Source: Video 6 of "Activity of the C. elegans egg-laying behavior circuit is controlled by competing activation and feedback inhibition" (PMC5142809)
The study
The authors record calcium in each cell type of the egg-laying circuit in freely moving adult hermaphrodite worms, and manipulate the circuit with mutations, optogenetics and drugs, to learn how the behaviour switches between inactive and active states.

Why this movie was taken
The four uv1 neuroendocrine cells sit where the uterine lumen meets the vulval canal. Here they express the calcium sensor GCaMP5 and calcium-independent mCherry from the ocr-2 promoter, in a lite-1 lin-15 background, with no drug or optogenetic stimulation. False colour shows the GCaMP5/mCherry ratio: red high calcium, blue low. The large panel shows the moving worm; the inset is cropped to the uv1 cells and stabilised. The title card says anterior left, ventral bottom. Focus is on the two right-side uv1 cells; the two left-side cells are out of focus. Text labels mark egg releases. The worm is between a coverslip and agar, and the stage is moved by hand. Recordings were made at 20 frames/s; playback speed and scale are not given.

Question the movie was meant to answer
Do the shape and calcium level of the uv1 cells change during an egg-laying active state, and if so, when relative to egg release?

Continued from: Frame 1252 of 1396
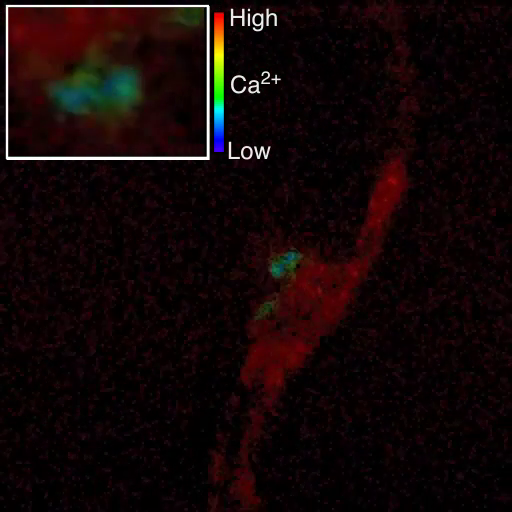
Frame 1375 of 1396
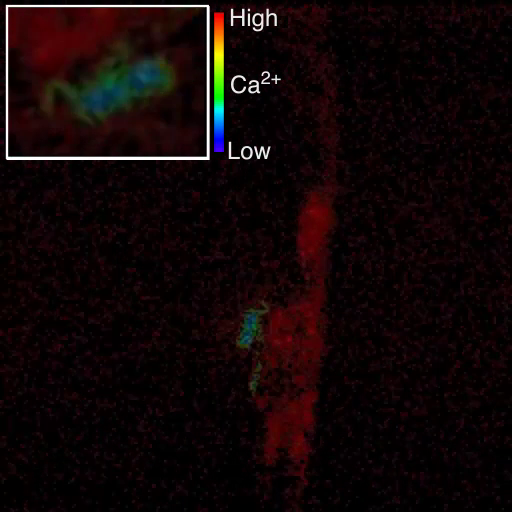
Both uv1 cells complete their return to resting calcium after the second egg, and no third release is marked. The anterior core is already low; the posterior core eases down to match it, so the two cells end nearly equal, as they began. Clearance has probably caught up with entry, leaving both cells ready to respond again.

A ventral bend passes the vulva and straightens without re-exciting either cell. The cells lengthen into a nearly continuous band along the body axis, like the band they formed as they recoiled after the second release, yet calcium stays low. That outline alone therefore does not set calcium. It is not a full test of stretch, however, because the wide separation that came before both calcium rises is not repeated; its extent or speed, or a coincident signal, probably matters.

A thin hooked process comes into view anterior to the anterior cell, most likely through focus. Midway, the strand also runs dorsally past both cells, so my attribution of it to the posterior cell was too narrow: it could belong to either right-side cell or to a left-side uv1 cell.

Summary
The uv1 cells join the uterus to the vulval canal, so each egg must squeeze past them. From other work, they contain tyramine and neuropeptides that inhibit egg laying, and activating them delays the next egg [PMC5398689], making them a candidate brake. In this movie both right-side cells began with low GCaMP5/mCherry (frames 136–355), while the body bent without exciting them. At the first marked release they were driven wide apart with calcium still low (frames 445–454), then snapped back together (frame 457). Calcium then rose strongly by frame 484, first in the posterior cell, stayed high around frame 526, and fell close to rest by frame 775. Further bends left it low through frame 898. A second release repeated the sequence: wide separation at low calcium (frames 1000–1012), recoil, then a rise from about frame 1015. The posterior cell peaked around frames 1060–1080, and both cells were back at rest by frame 1375. Stretch-gated calcium entry during passage probably drives these transients, but eggs, muscle activity and transmitter release were not visible. Frame numbers cannot be converted safely to real time because playback speed is unknown.

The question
Yes: the right-side uv1 cells change both shape and calcium around each of the two marked releases, and in the same order. Separation begins as the "egg laid" label appears (about frames 442 and 1000), with the cores near rest at the widest spacing. Calcium climbs only as the cells recoil, some 15 to 20 frames later (about frames 460 and 1015–1021), and peaks late in the label or after it. Calcium stayed low before the first egg and between responses (frames 355, 898).

The movie therefore shows deformation before calcium at both eggs. Two eggs, one worm and approximate labels still cannot separate stretch from a coincident signal, or show that uv1 inhibits laying.

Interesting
1. The posterior cell responded more strongly to both eggs (frames 526, 1063) but led only the first; at the second the anterior cell rose first (frames 1015–1021). Amplitude may follow strain or excitability, while the order may depend on how each egg presses. Confidence is moderate for amplitude and low for order, since tilt and overlap could bias the ratio. Test: measure strain and calcium in all four cells volumetrically across many worms, and probe each cell directly.

2. Calcium is still low when the cells are spread widest and rises as they recoil (frames 445–463, 1000–1021). Channel and sensor delays after stretch, the recoil itself, or a coincident signal could explain this. Spacing alone does not sustain calcium, because the cells stayed apart as it fell (frames 607–775). Confidence in the order is high for these two eggs, and in the cause low. Test: apply controlled vulval stretch and release with synaptic and peptide release blocked, with and without OCR-2.

3. The patch dorsally between the cells lagged their decline after both eggs (frames 586–775, 1099–1234), and the thin strand runs into it. It could be a uv1 process that clears calcium slowly; elsewhere these processes carry scattered vesicles, without clear clustered release sites [PMC13345242]. Confidence is low, because gut autofluorescence or a left-side cell could contribute. Test: label membranes and vesicles in single uv1 cells while imaging calcium.

